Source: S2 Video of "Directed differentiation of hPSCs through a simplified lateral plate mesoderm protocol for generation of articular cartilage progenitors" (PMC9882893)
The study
The authors take human embryonic stem cells (lines Man-13 and Man-7) through a stepwise, serum-free regimen of growth factors and small molecules intended to pass through lateral plate mesoderm, the embryonic tissue from which limb buds and heart arise. They then direct the cells towards cartilage, bone or heart lineages and test what they become.

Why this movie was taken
It belongs to the heart-lineage arm, used as a check on the lateral plate route. Cells at day 4 were cultured without the CHIR99021 (Wnt-activating) pulse given at days 5-6 in the limb arm, then moved to cardiac medium. This is a live culture at day 11, one of three such videos. It is a single greyscale panel that appears to be label-free transmitted light; no fluorescent marker is mentioned. The cell line used here, frame interval, playback speed and scale are not stated, and no clock or scale bar is visible in the first and last frames.

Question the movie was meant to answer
What, if anything, do the cells in this culture do during the recording, and do different regions behave alike?

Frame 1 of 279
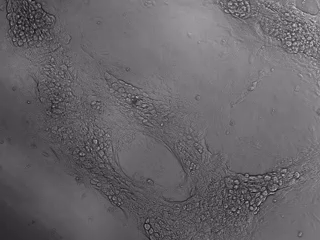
By day 11 the differentiating cells have gathered into a network: thick cords of packed cells join at a broad junction and enclose bare or thinly covered gaps, including an oval one whose smooth, curved edge suggests that the cords are under tension. Rounded, refractile cells heap up on the cords and in dense mounds, while flatter, elongated cells line the gap edges and probably act as a stromal or fibroblast-like scaffold. Without labels, contrast reports only thickness and cell shape, so no cell here can yet be called a cardiomyocyte.

Lateral plate mesoderm gives rise to both limb bud and heart. Here the cells missed the CHIR99021 pulse, so Wnt signalling was not boosted at days 5-6; in other pluripotent cell protocols, low Wnt after mesoderm formation favours cardiac fate. Cardiomyocytes made that way often begin contracting spontaneously at about this age: membrane depolarisation admits calcium, the sarcoplasmic reticulum releases more, and sarcomeres shorten. Gap junctions can spread the excitation, and adhesions pass the force to neighbours.

The movie therefore tests function: whether any cords shorten rhythmically, and whether separate regions move together, are dragged passively, or stay still. One frame shows architecture only; contraction cannot be judged yet.

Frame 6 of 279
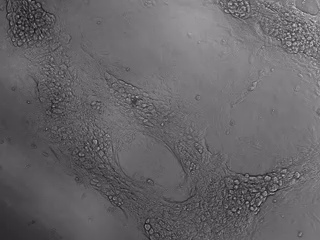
The cord network lets go slightly over these five frames, as if it is finishing relaxation from a shortening that began before the recording. Paired rounded cells on the left-hand cord's outer flank ease outward by roughly a tenth of a cell width, the mound at the cord's upper end shifts outward, and the junction and arm spread the other way. The lone cell in the oval gap and the slender strand across the open gap stay put, so tissue displacement explains this better than stage drift.

In other human stem cell-derived cardiomyocytes, relaxation follows calcium return to the sarcoplasmic reticulum or its expulsion from the cell, which lets sarcomeres lengthen. That could be happening here, with stretched matrix recoiling, but one small outward movement does not show a beat. Slow release of non-muscle actomyosin tension remains possible, and the unknown frame interval prevents separating the two.

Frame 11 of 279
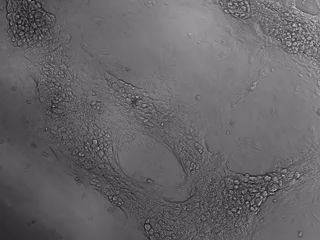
The culture is now mechanically at rest: no cord shortens, and the slight outward easing seen by frame 6 has stopped. Along the left-hand cord, the packed rounded cells keep their spacing, and the flat cells at its outer edge hold their position. The oval gap keeps its outline, and the dense mounds and the cord junction are equally still.

The cords' taut shape at rest therefore probably reflects steady tension, with non-muscle actomyosin and adhesions balancing each other, rather than active shortening. Any cardiomyocytes present could be between beats, at low cytosolic calcium. Stillness everywhere at once does not yet show whether the regions are coupled, or whether the earlier release belonged to a repeating cycle.

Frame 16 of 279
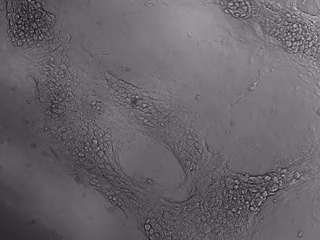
The mounds across the large open gap begin to contract while the cord network is still at rest. The rounded mound there shifts toward its packed neighbour by about a tenth of a cell width, and cells within the packed mound rearrange and look more refractile. Displacement together with changed cell arrangement points to real shortening, probably of cardiomyocytes beneath the rounded cells, rather than a change in sharpness alone.

The force does not visibly cross the open gap. The thin elongated cell strand at the gap edge keeps its length and angle, and the flat sheet near it is not dragged. The left-hand cord, the oval gap and the arm also hold their places, with at most a slight stir in the junction. These mounds therefore start on their own or ahead of the network, but one event cannot tell independent pacing from the leading edge of an excitation that will spread.

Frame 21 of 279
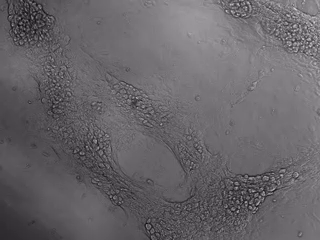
The cord network now contracts, joining the mounds across the open gap, which were already moving at frame 16. The left-hand cord draws in from both sides: its outer cells and the thin sheet beside them move inward while the lining of the oval gap shifts toward the cord. Flank cells travel about a quarter of a cell width, and the packed cells look more sharply outlined, as expected if the tissue thickens as it gathers. Opposing displacements cannot come from stage drift or focus alone.

The cord between the gaps also bunches, the arm shifts back toward the junction, and the mound at the left-hand cord's upper end is drawn down toward it. Across the open gap the rounded mound moves farther than at frame 16. The slender strand stays still, so direct pull through it does not explain why both sides are active.

Sudden shortening after rest suggests cardiomyocytes, probably a calcium-triggered sarcomere contraction. The mounds' earlier start fits excitation reaching the network after them, perhaps through gap junctions or tissue outside the field, though coincidence is possible after one event. Without relaxation and repetition, rhythm is unproven.

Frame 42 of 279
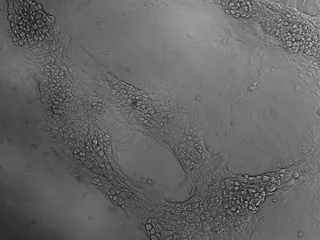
The culture completes one contraction, relaxes and contracts again, so the activity repeats. The network is still shortened at frame 27, has let go almost fully by 32, lies at rest at 37, and is gathered again at 42. The left-hand cord therefore looks similar at frames 21 and 42 because both fall within a contraction, not because it stayed still between them.

Return to the frame 11 resting shape makes progressive actomyosin compaction unlikely. It fits cardiomyocytes clearing calcium, with sarcomeres lengthening and stretched matrix recoiling, before a second trigger.

The mounds across the open gap beat too. They are already partly relaxed at frame 27, when the cords, arm and upper mound are still fully shortened, and they are contracted again by 42. They thus both started and finished the first beat ahead of the network. The slender strand and free debris on bare substrate do not move.

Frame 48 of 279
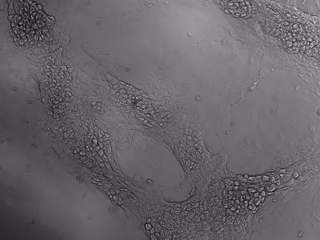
The network stays contracted and tightens a little further, so this is the later part of the beat already under way at frame 42. The paired rounded cells on the left-hand cord's outer flank and the arm tip move slightly farther inward, and the attached upper mound is drawn to its full excursion. The bright central cells shift inward as well, so the whole cord takes part and not only its flank.

The rounded mound across the open gap is already about halfway back to rest while the network is still at its peak. That repeats the order of the first beat, in which the far mounds finished early. Its earlier relaxation fits earlier calcium release and clearance there, although a shorter contraction would look similar at the end of the beat.

The slender strand and the lone cell in the oval gap barely move, so the tissue between the two regions carries little visible strain.

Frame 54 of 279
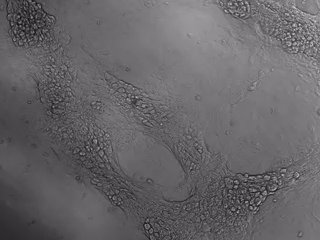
The junction now spreads outward, most likely because contracted tissue is relaxing. Cells along the outer margin of the junction mound, and the lone round cell at the tip of its arm, shift away from the centre, while a cell cluster on the opposite side of the junction moves the other way. The left-hand cord's outer flank and its attached upper mound also ease outward. Free debris near the arm stays put, so this is real tissue displacement.

Release is not finished: the arm keeps about a third of its displacement and the upper mound about half. The mounds across the open gap, by contrast, have returned fully to rest. The far mounds therefore relax first and the upper end of the left-hand cord last, which again fits an order of activation across the culture.

The opposite displacements fit cardiomyocytes clearing calcium so that sarcomeres lengthen and stretched matrix recoils; active pulling by the arm would not readily move both sides apart. Shared excitation is likely but not proved by movement. The slender strand shows no clear displacement.

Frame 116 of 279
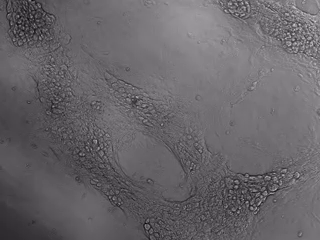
The culture beats repeatedly and elastically, with three contractions in this interval, beginning near frames 63, 84 and 105, and it is almost relaxed again at 116. Each time the cords, junction and mounds return to nearly the same resting shape. Repeated return favours cardiomyocytes clearing calcium after each sarcomere shortening, with stretched matrix recoiling, over steady non-muscle actomyosin contraction; label-free images cannot confirm the cell type.

The beat near frame 63 is caught partway and shows the order directly. The mound across the open gap is already fully contracted, the cord between the gaps is about three-quarters there, the arm about half, and the mound at the left-hand cord's upper end only a third. The left-hand cord's bright central cells are first drawn toward the junction, then reverse as the rest of the cord shortens. That reversal suggests early-activated tissue stretches neighbours that have not yet contracted.

Excitation therefore probably travels from the far mounds' side and reaches the upper left-hand cord last. Gap junctions are the likely route, but a mechanical trigger is possible. The slender strand does not move with any beat.

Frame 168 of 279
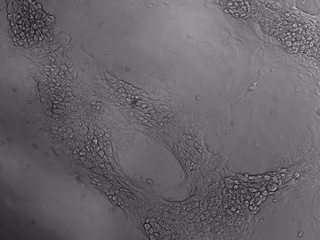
The culture keeps its rhythm and its elastic return through three more contractions, beginning near frames 121, 142 and 158. The cords and gaps recover nearly the same resting shape between beats, most clearly at 137. Steady, ratchet-like actomyosin shortening should have narrowed the cords or widened the gaps by now, so sarcomere shortening followed by calcium clearance and elastic recoil remains the better explanation.

The beats do not weaken. The arm and the left-hand cord's flank shorten as far near frame 163 as in earlier beats. Frame 168 falls during relaxation: the arm keeps about a third of its displacement and the upper mound about half, while the rounded mound across the open gap is nearly at rest.

The beat near frame 121 starts in the same order as the one near 63, with the far mound ahead of the cord between the gaps, then the arm, then the upper mound. Repetition of this order argues against independent pacemakers that happen to coincide. The slender strand remains still.

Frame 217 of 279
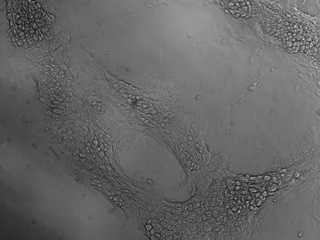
Frame 217 catches a new contraction crossing the culture, probably with early cardiomyocytes already shortening while later ones are still at rest. The rounded mound across the open gap has covered about three-quarters of its movement and the cord between the gaps nearly two-thirds, but the arm only a third and the left-hand cord's attached upper mound almost none. The bright central cells of the left-hand cord are drawn toward the junction, and the cord's still-relaxed upper part lies looser and flatter than at frame 168, perhaps partly because it is being stretched.

Two complete beats precede this, beginning near frames 179 and 195, with rest again by about 210. The one near 195 was caught just as early and shows the same order. Specks on the thin sheet beside the left-hand cord move in and out with the beats, whereas free debris beyond the arm stays put, so strain reaches the sheet or matrix around the cord.

The network recovers its resting form between beats, so cycling has not visibly remodelled it. The slender strand still shows no matching displacement.

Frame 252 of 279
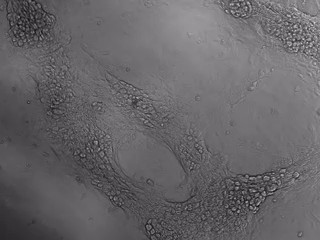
The beat caught starting at frame 217 runs to full contraction by 221 and relaxes by about 231; another follows, gathered at about 237 to 242 and loose at 247. The network returns to nearly the same resting shape after each, so contraction has probably reached a balance with elastic matrix and non-contractile neighbours.

By frame 252 a further contraction is sweeping in. The rounded mound across the open gap is almost fully shortened, the cord between the gaps nearly so, the arm about two-thirds and the mound at the left-hand cord's upper end half. This is the order seen at 217, caught slightly later, and it explains why the arm tip and the cord between the gaps sit farther inward now. The left-hand cord's bright central cells are again displaced toward the junction before the rest of the cord pulls back.

A repeated order of activation supports conduction through a coupled tissue, although movement alone cannot distinguish electrical spread from stretch-triggered contraction. The slender strand still does not move, and cell type remains unproven.

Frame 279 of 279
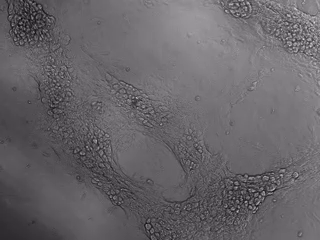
The network completes another elastic beat and ends the recording shortened, probably as calcium again engages sarcomeres in cardiomyocytes within it. The contraction caught at frame 252 is full at 258, partly released by 263 and gone by 268; the tissue gathers again by 273 and stays shortened to 279. Fast gathering followed by slower release fits a triggered contraction better than slow actomyosin remodelling. The left-hand cord's outer flank and the tissue on its opposite side draw toward each other, and its bright central cells move as well.

The packed mound at the cord's upper end is drawn toward it with each of these beats. It is also among the last to relax, keeping about two-thirds of its displacement at 263. It could be contracting late or being passively held.

The mounds across the open gap beat in step but early: the rounded one is nearly relaxed at 263 and has begun to ease by 279, while the arm is still at its peak. Only the slender strand and nearby thin tissue show no clear movement. The culture therefore shows repeated, ordered contraction across separate regions, consistent with heart-lineage cells, but label-free movement cannot establish their identity, electrical coupling or beat rate.

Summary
The cords, the junction and the dense mounds, including those across the open gap, contract and relax together as one repeatedly beating culture. Probable cardiomyocytes shorten, pull non-contractile neighbours and matrix inward, then let go. At frame 1 the network is finishing a release; it rests from about frame 6 to 20, although the mounds across the gap begin to contract at 16. The network then contracts from about frame 21. Fourteen contractions begin by frame 279, spaced 15 to 21 frames apart, about 19 on average. Flank cells move roughly a quarter of a rounded cell's width, excursions do not fade, and each full release returns nearly the same shape, so the tissue neither ratchets tighter nor tears.

Regions move in a fixed order. In the beats caught partway (near frames 63, 121, 195, 216 and 252), the mound across the gap leads, the cord between the gaps follows, then the arm, and the mound at the left-hand cord's upper end comes last. The far mounds also relax first. The image refreshes only about every five frames, so abrupt steps and holds cannot be read as calcium kinetics.

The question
Largely answered. The culture beats repeatedly: rest at frames 11, 37 and 137, contraction at 21, 48, 163 and 279, partial release at 168. Regions share the same rhythm but differ in timing and direction: cords and mounds gather inward, the far mounds lead, and the upper left end lags by up to about one image. Thin tissue differs: the slender strand stays still, while sheet beside the left-hand cord is dragged. This supports functional cardiac differentiation, but does not prove cell identity. In other lateral plate-derived cultures, cardiomyocytes with pre-epicardial cells form dense aggregates that join into a beating syncytium (PMC8370973), a similar arrangement. Rate in seconds is unknown. Coarse sampling could still hide a faster beat, though the quick gathering and slower release look like a properly ordered twitch.

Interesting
1. The mounds across the gap move before the network, although the slender strand between them is still. They probably lie nearer the pacemaker, with excitation arriving through thin tissue or cells outside the field; fibroblasts can connect cardiomyocytes electrically but slow conduction (PMC3123623). Confidence is high for the order, low for the route. Faster voltage or calcium imaging, then cutting the connecting tissue, would test it.

2. The first network rest lasts about 15 frames, three recorded images, whereas later full rests last about one. The far mounds pause too, so the pacing region itself may have skipped or delayed a beat. Two companion recordings with the same image timing are already cycling from the start, which gives no sign of a common start-up fault. Confidence is low, because it is one pause. Longer recordings would test it.

3. The left-hand cord's bright central cells are drawn toward the junction early in a beat, then reverse as the rest of the cord contracts. Early tissue probably stretches late tissue, and specks on the surrounding sheet move too. Confidence is moderate for this reversal, low for where force arises. Traction-force microscopy followed by cardiac troponin T and connexin 43 staining of the same field would locate the force generators and possible junctions.

